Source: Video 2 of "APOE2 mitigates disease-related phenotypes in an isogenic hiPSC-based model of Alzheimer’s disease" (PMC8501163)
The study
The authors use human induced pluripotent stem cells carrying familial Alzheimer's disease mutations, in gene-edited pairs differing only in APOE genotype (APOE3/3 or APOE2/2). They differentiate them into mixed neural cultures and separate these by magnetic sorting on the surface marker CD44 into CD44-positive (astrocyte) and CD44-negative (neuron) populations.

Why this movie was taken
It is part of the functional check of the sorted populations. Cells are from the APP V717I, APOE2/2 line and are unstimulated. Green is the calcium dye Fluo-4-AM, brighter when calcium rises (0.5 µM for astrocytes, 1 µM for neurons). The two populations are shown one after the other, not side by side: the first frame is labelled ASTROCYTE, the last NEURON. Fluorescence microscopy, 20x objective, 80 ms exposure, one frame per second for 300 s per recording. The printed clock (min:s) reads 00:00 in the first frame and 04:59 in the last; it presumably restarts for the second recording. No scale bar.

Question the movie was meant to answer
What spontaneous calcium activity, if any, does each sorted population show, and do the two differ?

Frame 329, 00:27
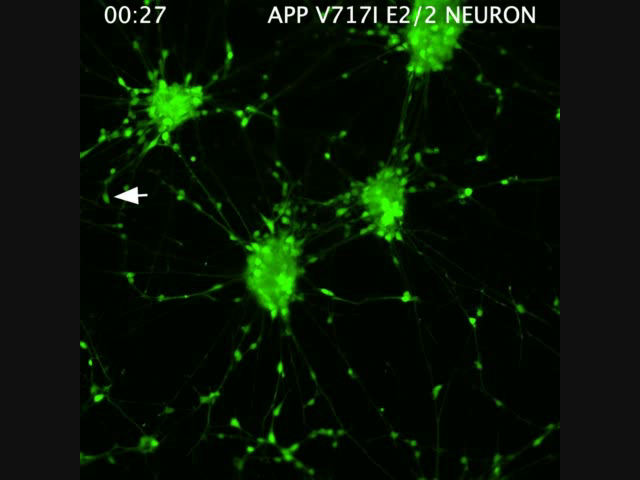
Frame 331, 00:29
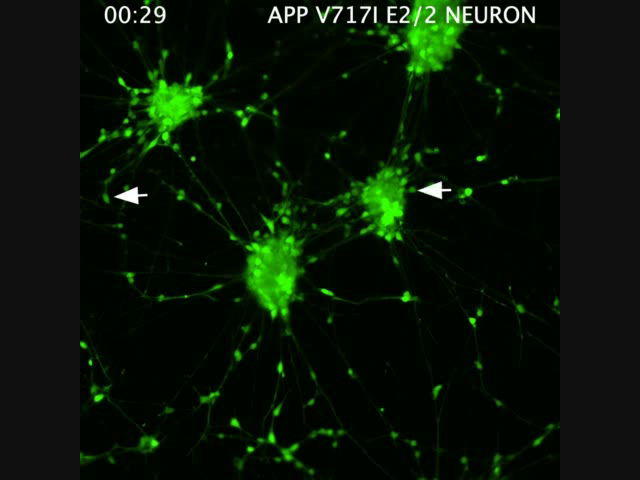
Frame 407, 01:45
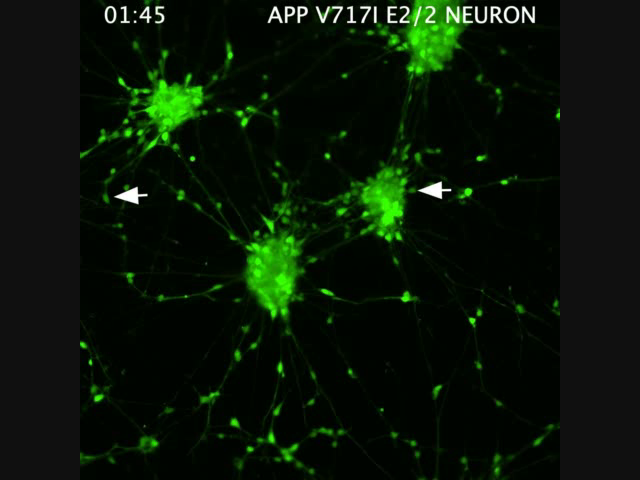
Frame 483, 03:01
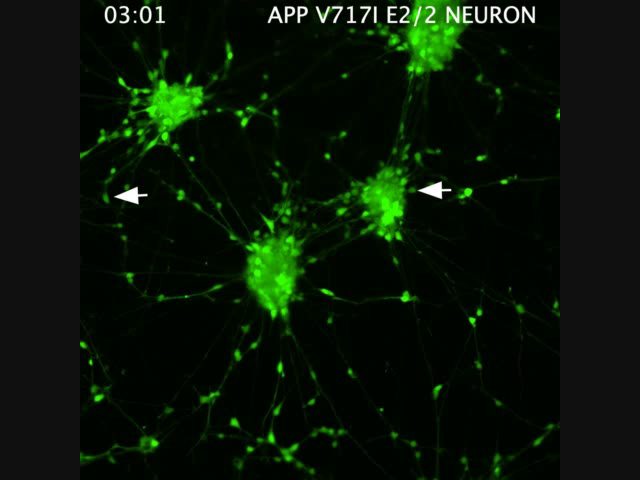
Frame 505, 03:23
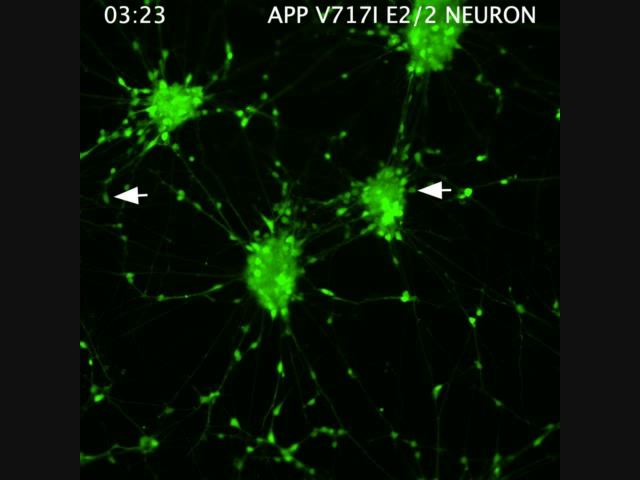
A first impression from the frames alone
The first arrowed neuron may follow the long neurite by a few seconds for five cycles and then slip, so the two may be weakly coupled rather than independent. My notes called these independent, but the logged times suggest otherwise. The neurite brightens near 00:15, 00:37, 01:01, 01:27 and 01:49; the neuron pulses near 00:19, 00:39, 01:05, 01:33 and 01:53, so it lags by 4, 2, 4, 6 and 4 s. Successive intervals also lengthen and shorten together (22, 24, 26, 22 s against 20, 26, 28, 20 s). Later lags grow to about 12 s, then return to about 6 s near 03:07, and the neuron then adds extra pulses. Inference: intermittent phase locking with slips, as weakly coupled or commonly driven oscillators show; seconds-long lags would need slow polysynaptic or modulatory coupling, or a shared slow drive. Two oscillators with similar periods can also stay aligned for several cycles by chance. Times mix onsets and peaks at two-second resolution.

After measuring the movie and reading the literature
Neuron tracks a passing fibre, then loses step
In one calcium recording, a neuron pulsed about six seconds after a long nerve fibre for five of the fibre's twelve events, all at the start, and then lost step; the fibre runs close past that neuron, but whether they influence each other is untested.

Whether the neuron is coupled to the fibre cannot be settled here: there is no receptor block, no stimulation, one five-minute recording, and only two-second sampling. The test that can be made on the whole recording, phase locking, falls short (p = 0.06).

What is seen is this. Most sorted human neurons in the movie pulse to their own rhythms. Two elements are fairly regular: the arrowed neuron at the left, every 23 s on average, and a thin fibre that brightens about every 26 s. For 5 of 12 fibre events, the first five, the neuron pulses 5.0-6.8 s later, and the four intervals vary together (r = 0.93). For the last seven it does not (0 of 7). Later pulses fall 10-16 s after the fibre, or about 4 s before its next event; the claimed return to 6 s near 03:07 is about 10 s. Intervals over the whole recording do not covary (r = 0.14).

The early run is unlikely by chance: p = 0.0015 per pair and 0.008 after searching all 28 pairs of distinct elements. That figure is fragile. Dim fibre pixels are held between 12 s compression keyframes. With plausible timing error the spread is about 3.4 s, for which the family-wise chance is 0.09. A simpler onset rule gave looser lags of 2-8 s. And the pair was picked by looking.

The fibre's signal can be followed about 589 pixels across the field. It runs close past this neuron and reappears on its far side, so it does not end there. At the putative contact the signal does not exceed a matched null (p = 0.2), so contact is possible but not shown. Most of the fibre brightens within about one 2 s sample, so the lag is not travel time; any influence would have to be slow or modulatory, which is untested.

No comparable pair was found in five other movies, a weak negative because they contain few regular oscillators.

The paper plots what looks like this neuron in Fig. 3E but not the fibre or any timing, and its sorted-population supplements contain no calcium data. Nearest opened work is PMC4022488, where an imposed synapse produces locking and slipping. What would be new is a five-cycle, seconds-delayed alignment of one fibre and one human neuron.

I judge chance alignment about 60% likely and intermittent coupling about 30%.

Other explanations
1. Weak, intermittent coupling or slow modulation between fibre and neuron 1 (about 30%). For: the tight five-event run (family-wise 0.008) and the fibre passing the neuron: its signal is clear on both sides, at x 123-280 and x 84-96. Against: it must fail for the last 7 fibre events; the signal is not significant at the putative contact (p = 0.2) or over the neuron (p = 0.07); overlap in projection is not a synapse; and the fibre brightens within about one 2 s sample along most of its length, so 5-7 s is not travel time. Direction is untested.
2. Common slow drive to both (about 5%). For: shared early intervals. Against: the next best of 28 pairs has a spread of 6.0 s, and the correlation maps show no field-wide synchrony.
3. Compression artefact (about 3%). For: held pixels between 12 s keyframes. Against: the bright neuron is well sampled and fibre onsets spread over keyframe phases. Compression adds roughly +/-2 s error, not the rhythm.
4. The fibre is neuron 1's own axon (about 2%). Against: lag-0 correlation 0.03, different periods, and the fibre signal continues left of the neuron.

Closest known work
Nearest, PMC4022488 (opened): one biological neuron coupled by dynamic clamp to a model neuron alternates between 1:1 locking and slipping because of slow noise in its period. Same: locking then loss of it. Differs: known imposed synapses, faster spiking, locking defined as 20 or more cycles (here 5).
PMC6739638 (opened): human organoid-derived cultures show mostly non-synchronised calcium transients early, with small synchronised groups. Same: asynchronous human neurons with local coordination. Differs: no seconds-long lagged fibre-to-cell pair in the passages read.
PMC12607754 (abstract opening only): gap-junction-dependent synchronous oscillations, about 0.2 Hz, pharmacologically induced. PMC4559804 (abstract opening only): theory of intermittent phase slips in weakly coupled neurons.
Left as new, if real: a five-cycle, seconds-delayed alignment between one fibre and one neuron in a human culture.

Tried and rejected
Keyframe cadence as source of the fibre rhythm: rejected by onset phases. Fibre and neuron as one cell: rejected by lag-0 correlation 0.03. My earlier reading that the fibre ends at the neuron: rejected, its signal continues to the left edge region. My earlier comparison of searched column maxima with single-pixel background was too lenient; with a matched null the contact zone is not significant. The fixed-path test in a check is positive at every segment, including the contact, but the path was drawn from the same map, so it is not counted. The 24 same-movie pairs with spread <=2.5 s in a check include many duplicate regions on one neurite or neuron; a check repeats the test with eight distinct elements. The cross-correlation peak near 6 s (0.41) reuses the same early events and is not separate evidence. Conduction along the fibre cannot be resolved at 2 s.

